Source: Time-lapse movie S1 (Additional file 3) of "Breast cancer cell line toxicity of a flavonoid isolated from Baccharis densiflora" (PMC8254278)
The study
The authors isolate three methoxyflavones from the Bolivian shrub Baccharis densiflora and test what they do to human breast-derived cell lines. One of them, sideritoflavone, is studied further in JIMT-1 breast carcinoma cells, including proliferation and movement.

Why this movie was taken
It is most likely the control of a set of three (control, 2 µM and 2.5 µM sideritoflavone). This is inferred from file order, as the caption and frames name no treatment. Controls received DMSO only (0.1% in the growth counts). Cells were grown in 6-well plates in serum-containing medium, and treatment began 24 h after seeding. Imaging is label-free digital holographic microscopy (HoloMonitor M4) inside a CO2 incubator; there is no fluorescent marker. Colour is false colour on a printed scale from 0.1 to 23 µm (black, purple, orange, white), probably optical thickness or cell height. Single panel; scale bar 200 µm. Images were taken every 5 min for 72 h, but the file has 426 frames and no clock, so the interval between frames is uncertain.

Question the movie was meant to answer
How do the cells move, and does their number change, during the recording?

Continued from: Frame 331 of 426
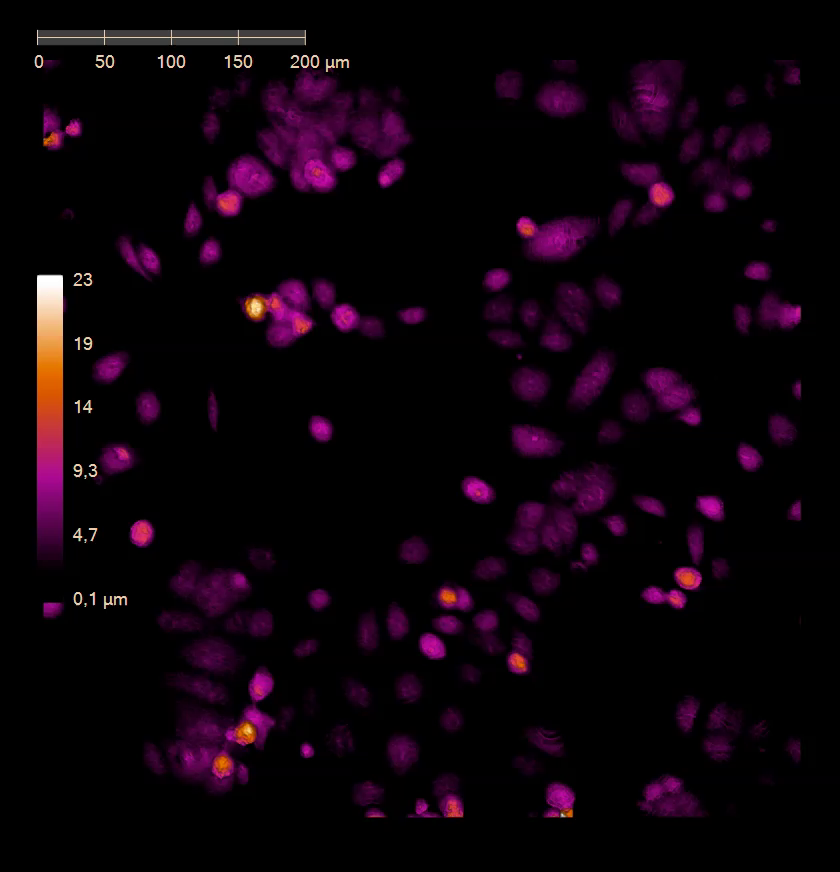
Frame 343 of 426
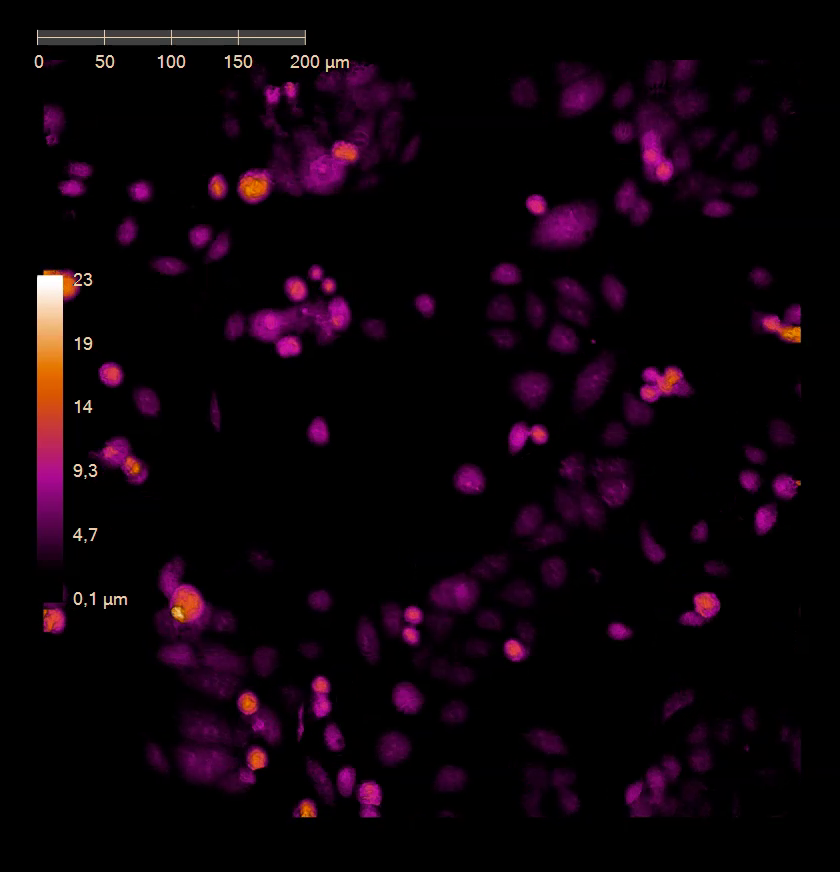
The JIMT-1 cells remain in strong mitotic activity, with at least eight mothers dividing and the count reaching roughly 165–175. At right-centre, two overlapping broad neighbours round, separate and cleave almost together into a knot of four thick daughters. A cell between lower centre and lower left shows a dense bar across its rounded body, probably the metaphase chromosome plate, then splits at right angles to it. The isolated lower-left sisters part, stay joined by a thin bridge, then draw back together.

The extremely thick left-central cell flattens into its group, arguing against damage, while two neighbours round and one cleaves. A large cell beside the upper patch is now rounded, probably entering mitosis.

Two thick lower-left cells stay round throughout, far longer than dividing neighbours, suggesting mitotic delay or weak attachment. Above them, a spread cell rounds while a dense spot shifts across it, perhaps a small overlying cell or dying fragment. The upper giant stays single.

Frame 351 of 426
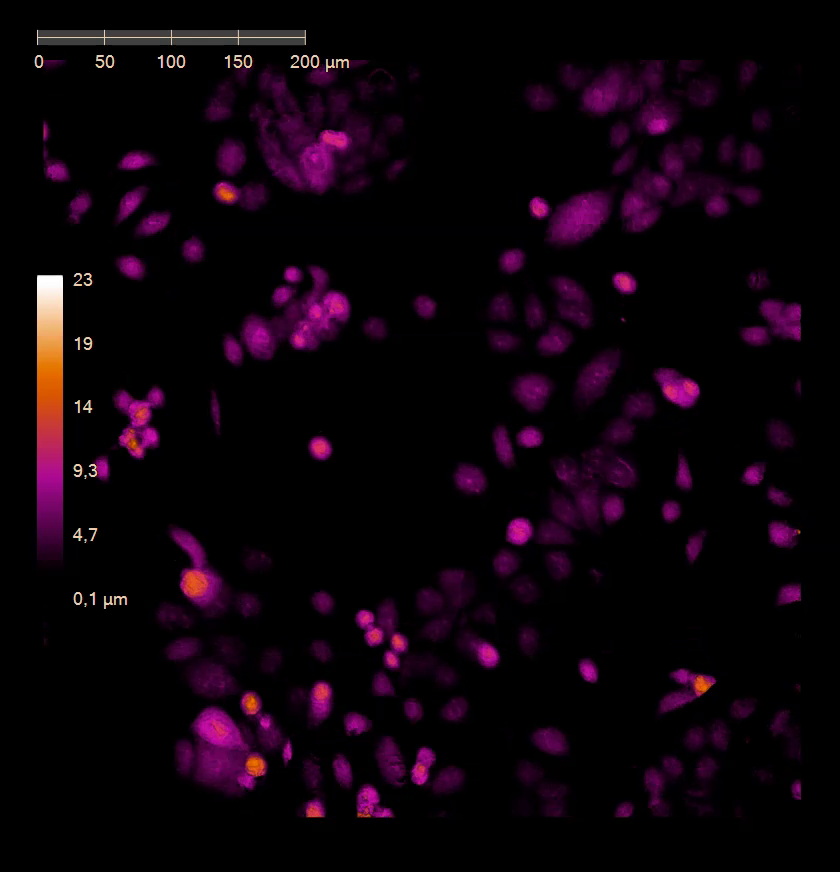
The JIMT-1 cells keep dividing, with at least five mothers completing mitosis. The large rounded cell beside the upper patch does divide, as I suspected: its two thick daughters separate and soon flatten, while a smaller thick neighbour stays compact throughout. At far left, a round cell elongates and cleaves, then its progeny draw together with nearby cells into a tight cluster, so division and contact both build the group. In the left-central group, the lower rounded cell splits first, and its small daughters settle back among their neighbours. At lower centre, a cell beside the earlier sister pair rounds and divides, leaving four small thick bodies. Three other cells have newly rounded up, probably entering mitosis.

Migration can also be sustained: a thick cell at lower right travels about 60 µm steadily, ending among thin, stretched neighbours.

The shifting dense spot at lower left merges into one persistently round body, so its origin stays unclear. The two round cells below it have not divided, strengthening delay or weak adhesion. The count remains roughly 165–175.

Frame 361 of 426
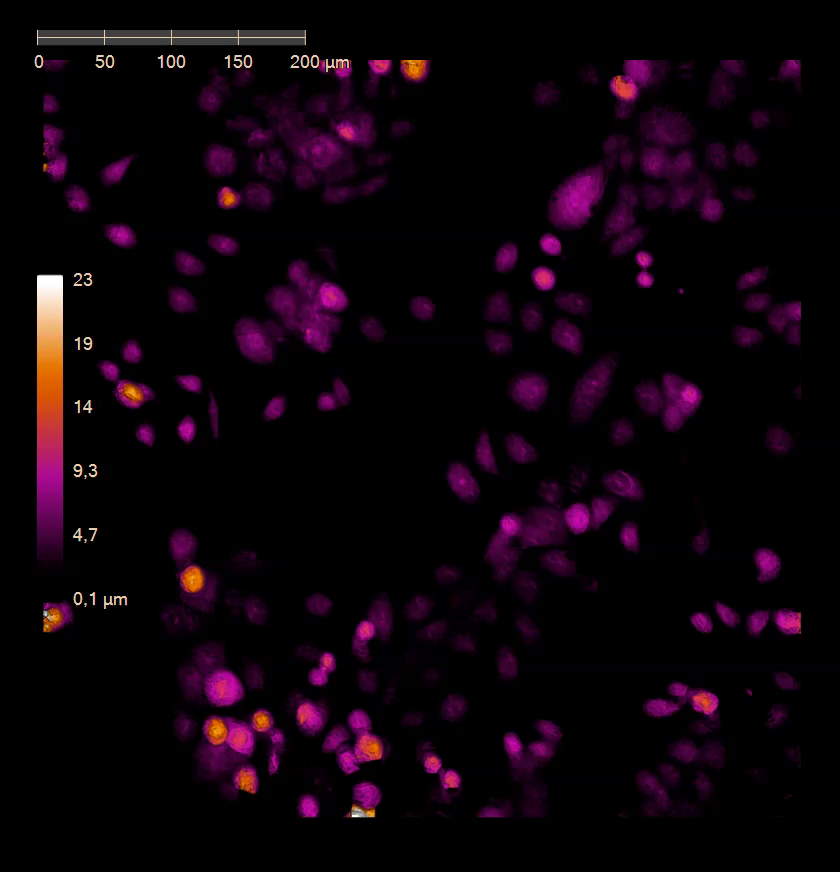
The JIMT-1 cells keep dividing, and at least six mothers complete mitosis. At lower left, a large, broad cell gradually gathers into a thick rounded body, then cleaves late into two daughters; the thinner cell above it is now rounding too, probably following it into division. The isolated left-central cell splits early, and its daughters press back together before the site rearranges. Rounded cells at upper right, right-centre and lower centre also give pairs, supporting rounding as preparation for mitosis.

Contacts between daughters are reversible. The chain of four at lower centre separates, with two small cells travelling together about 20–30 µm away. The far-left cluster first packs into a very thick knot, then disperses, leaving one thick body, so its contacts were not lasting.

Three thick lower-left cells still have not divided despite mitosis beside them, favouring a cell-specific delay or weak adhesion. The count is about 170–180, partly through cells entering at the edges.

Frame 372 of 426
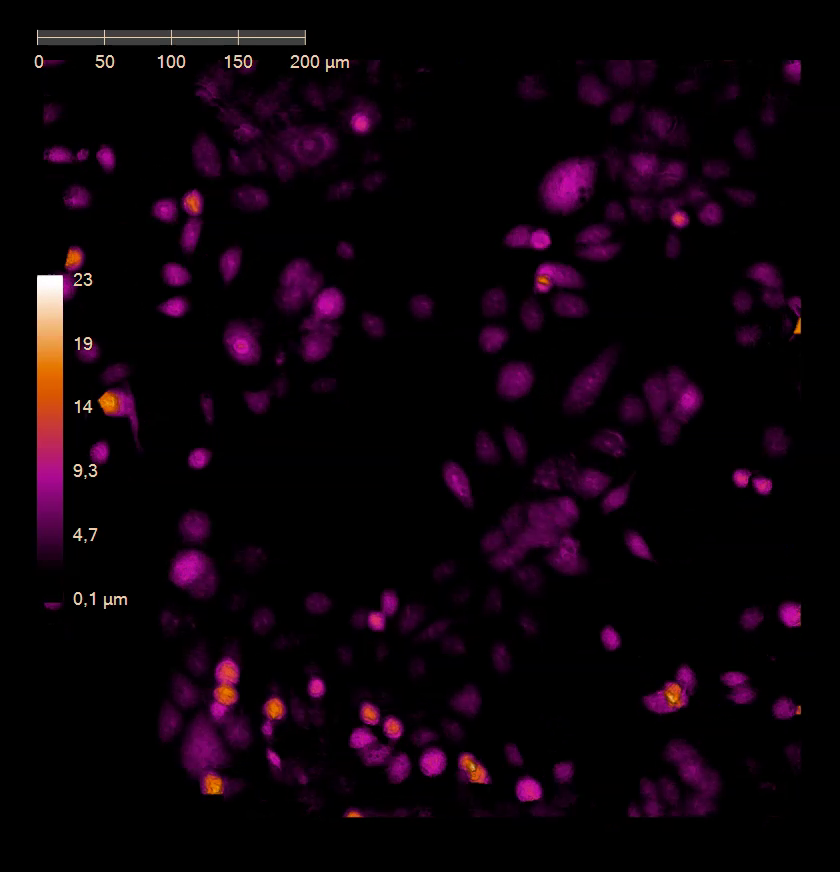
The JIMT-1 cells keep dividing, with at least five mothers splitting, and the count reaches roughly 185–200. At lower centre a spread cell rounds, thickens, furrows and gives two daughters within about seven frames, so an unhindered mitosis is quick here. The large rounding lower-left cell I expected to divide does so at about frame 370: two thick bodies replace it, although neighbours overlap them. Other mothers cleave at right-centre, lower centre and near the right edge; the lower-centre sisters end about 20 µm apart.

One persistently thick lower-left cell, by contrast, flattens into a broad body without visible division after about 25 frames of rounding. It may have left mitosis without splitting (slippage), or simply settled and re-adhered. Two other thick round cells nearby persist, so their delay or weak adhesion remains unexplained.

The right-centre cluster flattens as its rounded members respread. The upper giant becomes rounder but stays single, perhaps contracting before another mitosis.

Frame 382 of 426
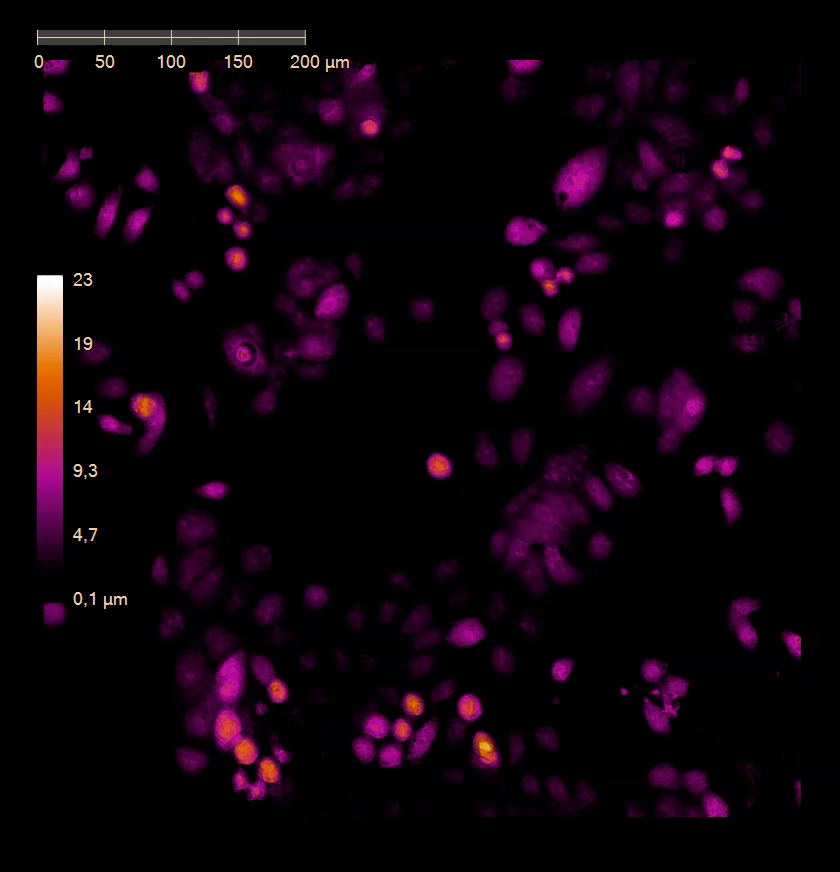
The JIMT-1 cells keep dividing, with at least six mothers splitting. One broad lower-left cell gathers within about two frames into a very thick body, stays rounded for several more, then cleaves at frame 380 into two thick daughters. It is not the persistently round cell that flattened: that one lies more than 100 µm farther up the group, stays thin and does not round again, so slippage remains possible there. The paired bodies above the new mother thin together, fitting respreading after division, but thick neighbours still have not split.

Other mothers divide at right-centre, upper right, upper left and near the lower edge. An isolated spindle-shaped cell at lower centre contracts within one frame into a thick round body, probably entering mitosis as it releases its long adhesions.

At lower right, a dense body becomes ragged and disappears, leaving thin, jagged cells and tiny fragments: probably a dying cell breaking up, though rough detachment is possible.

The upper giant stays single and becomes oval, so its earlier rounding did not lead to mitosis. The count is about 190–200.

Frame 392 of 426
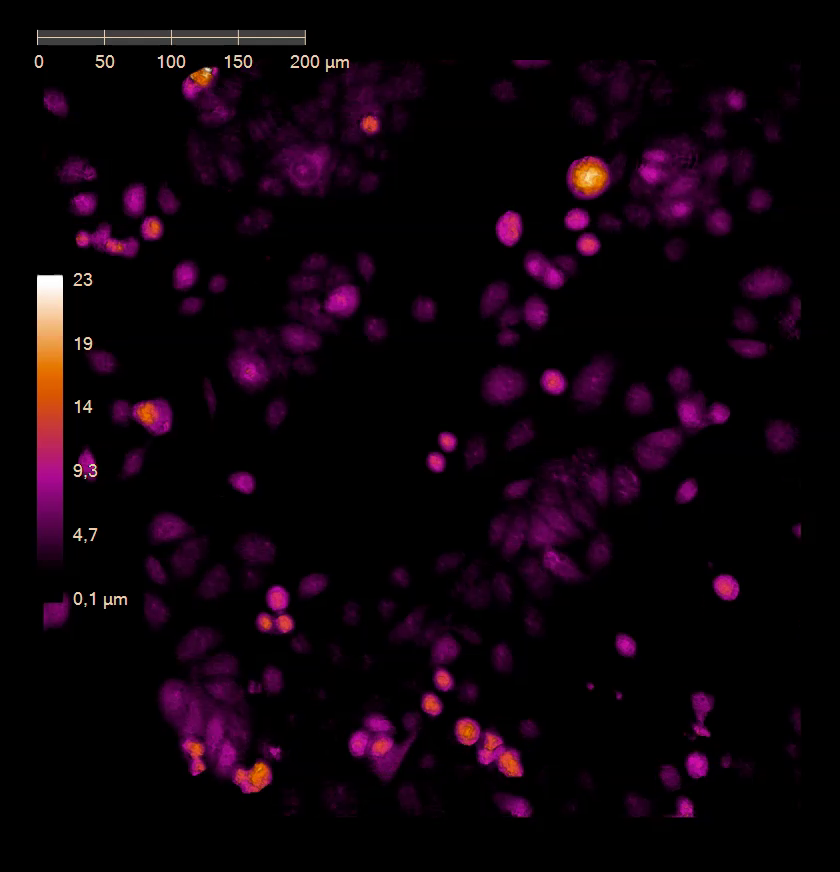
The largest upper-right cell, the upper giant, re-enters mitosis: it thickens while still tapered at frame 387, is a very thick sphere one frame later, and has not yet divided. If its earlier cytokinesis failed, that did not stop it cycling; such doubling often triggers p53-dependent arrest (PMC8881269), which many carcinomas lack. Its brief rounding before was therefore not a block.

The contracted spindle cell at lower centre splits at frame 385, five frames after it rounded, confirming mitosis; its daughters swivel around each other but stay thick. At lower left, a spread cell rounds and cleaves within a few frames, while the persistently thick cell beside it apparently flattens without dividing. Broad cells there respread. The thickest lower-centre body gives two or three lobes, probably daughters, though its core was briefly unreadable.

Several thick upper-left cells shift tens of micrometres outward together, so weak attachment and drift may contribute besides crawling. The ragged lower-right remnants scatter, favouring death. The count is about 190–205.

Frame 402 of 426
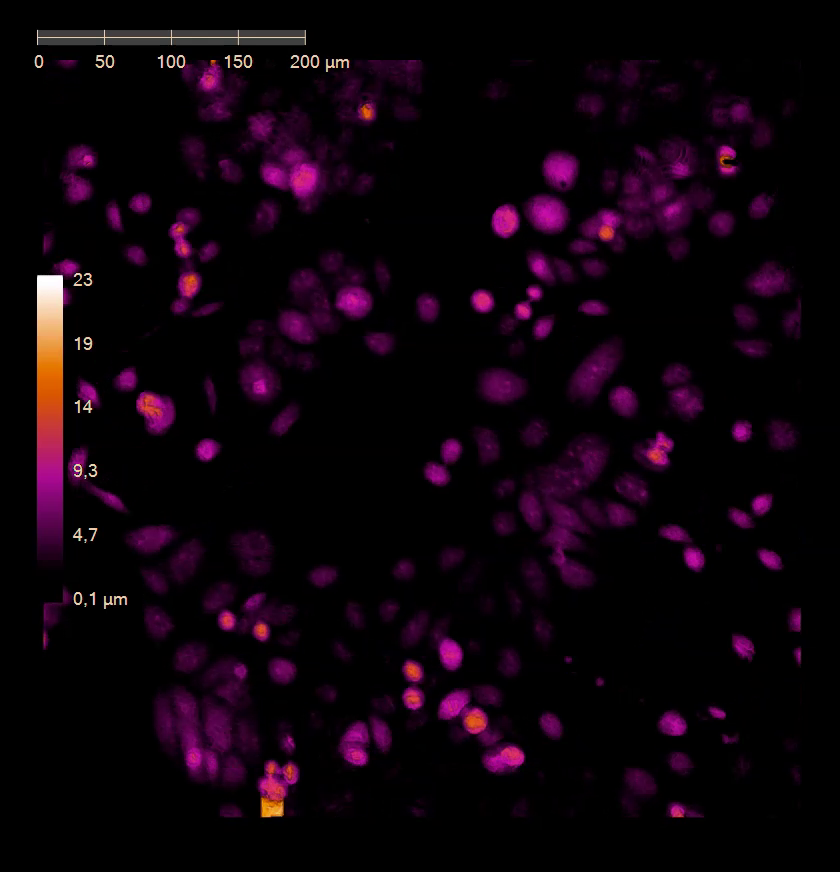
The upper giant cell completes mitosis, so its probable failed cytokinesis did not stop it dividing later. Its sphere abruptly becomes several thick, ragged lobes, then about three bodies, and finally two large, smooth ones roughly 34 µm apart. The extra lobe could be a furrow regressing after a multipolar division, or strong cortical blebbing as the cell divides. Because such lobes prove transient, the earlier three-lobed stage is weaker evidence of multipolarity than I suggested.

At least four other mothers divide in this right-hand area. A small one between two broad cells throws its daughters apart, joined by a thin strand. They draw back together, then travel upward and end about 40 µm apart, so bridge recoil gives way to crawling. Above them, another cell rounds, thickens into a dense band and cleaves within about six frames; its thin neighbour rounds as it splits.

The lower-centre sisters are finally thinning, consistent with re-adhesion. The count rises to about 200–215.

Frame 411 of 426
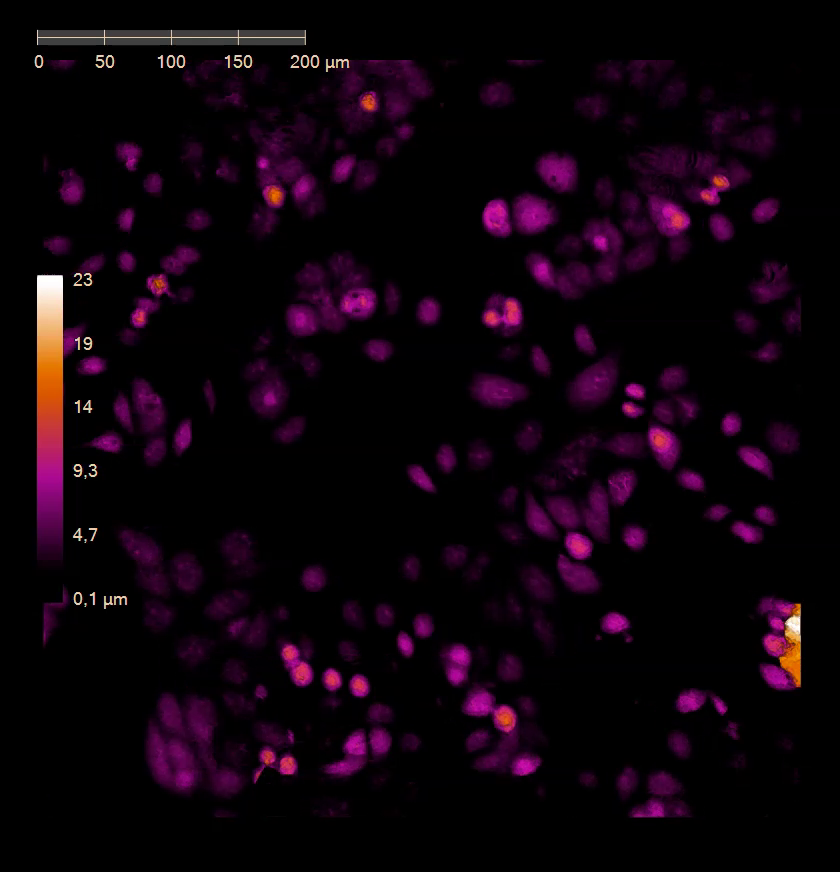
Two JIMT-1 cells at lower right migrate persistently, on straighter paths than the lower-left cell that roamed earlier. One crawls from the open area to the thin right-centre cluster, covering roughly 110 µm in nine frames. Another, below it, travels about 85 µm; it passes two tiny bodies, probably remnants, which then move with it, suggesting they stick to its surface. Engulfment is not visible. These steady paths fit stable actin-driven polarity, though no guiding cue can be identified.

Division continues. At right-centre a cell rounds, thickens and cleaves by frame 409, and a large lower-centre cell splits by frame 407. A thin cell at the cluster's base rounds within two frames, probably entering mitosis. The ragged two-lobed cell above the cluster instead becomes one tapered, thick-cored body: overlapping sisters or failed cleavage.

The upper giant's two daughters remain separate, supporting complete division, and the left-central clump respreads. The count is about 210–225; the saturated block at the right edge is probably reconstruction error.

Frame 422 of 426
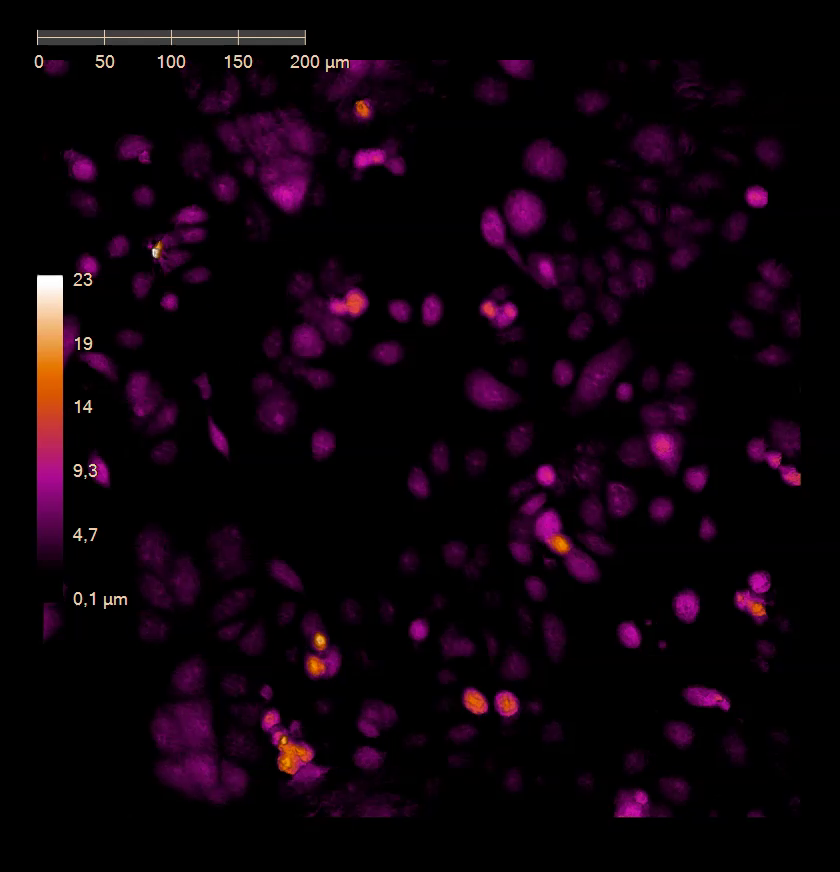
The right-centre cluster passes through a fast, clustered round of mitosis, showing how briefly these JIMT-1 cells give up their spread shape. The base cell I suspected of entering mitosis thickens by frame 413 and cleaves by 415. Two thin cells at the cluster's left side are still spread at 413, round by 415 and already paired by 417. Their daughters then thin or move apart, while a dense body remains at the base, perhaps an overlapped daughter.

The cell carrying tiny bodies turns back after about 60 µm and retraces most of its path, the bodies still beside it, so its polarity is less stable than I suggested. Two lower-centre neighbours end thick and round, probably both in mitosis.

The upper-right group loosens, but its apparent thinning cannot be read as spreading: unrelated cells there lose signal together while other regions hold steady, which points to a drifting optical baseline. Lower-left cells pile into very thick, ragged clumps, where mitosis, overlap and damage cannot be separated. The count is roughly 210–225, about fivefold the start, though edge traffic contributes.

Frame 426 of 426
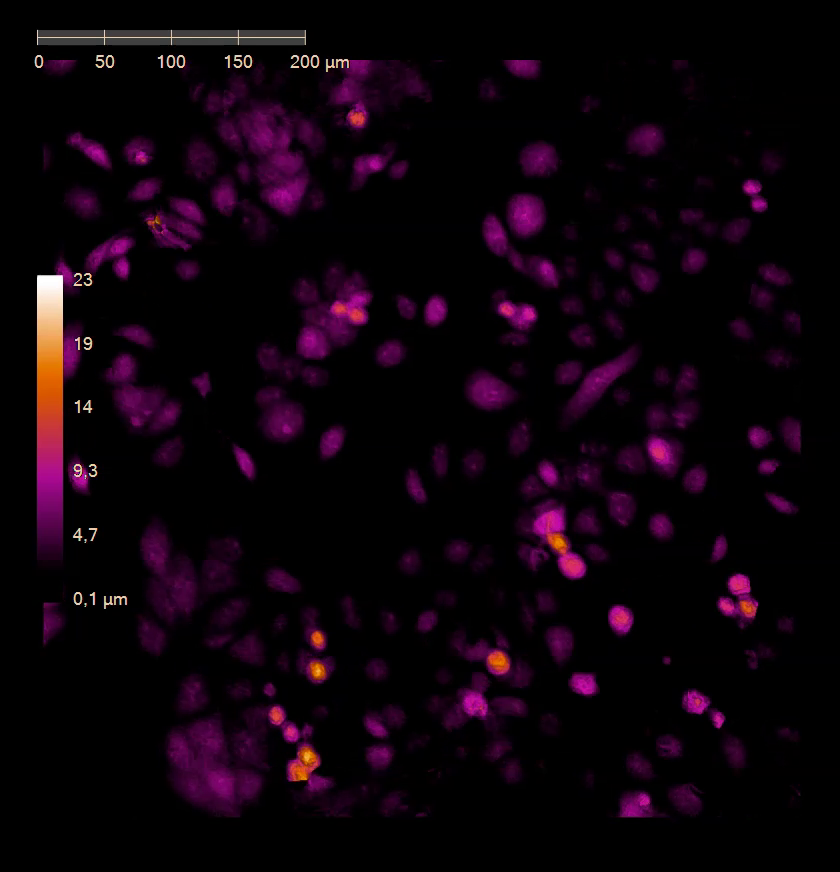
The JIMT-1 population ends still cycling. At upper right a thick round cell cleaves within one frame into two daughters about 13 µm apart; the thin cells around it keep fading together, probably the same baseline drift rather than cell loss. The tapered cell at the base of the right-centre cluster rounds and thickens, probably entering mitosis.

The two thick lower-centre neighbours diverge: one stays rounded, while the other turns ragged and thinner without clearly cleaving, so blebbing, respreading or damage are all possible. At lower right a bent body parts into unequal pieces, either two cells or a cell shedding a fragment.

Two open-area cells each travel about 50 µm in four frames. Only one tiny body follows; the other stays behind, so my note that both stick to one cell was too strong. A large spindle near right-centre stretches from about 64 to 80 µm, fitting polarised traction.

The upper giant's daughters remain separate. The count is roughly 210–225, a little over two net doublings including edge traffic; open space and continuing mitoses show no plateau.

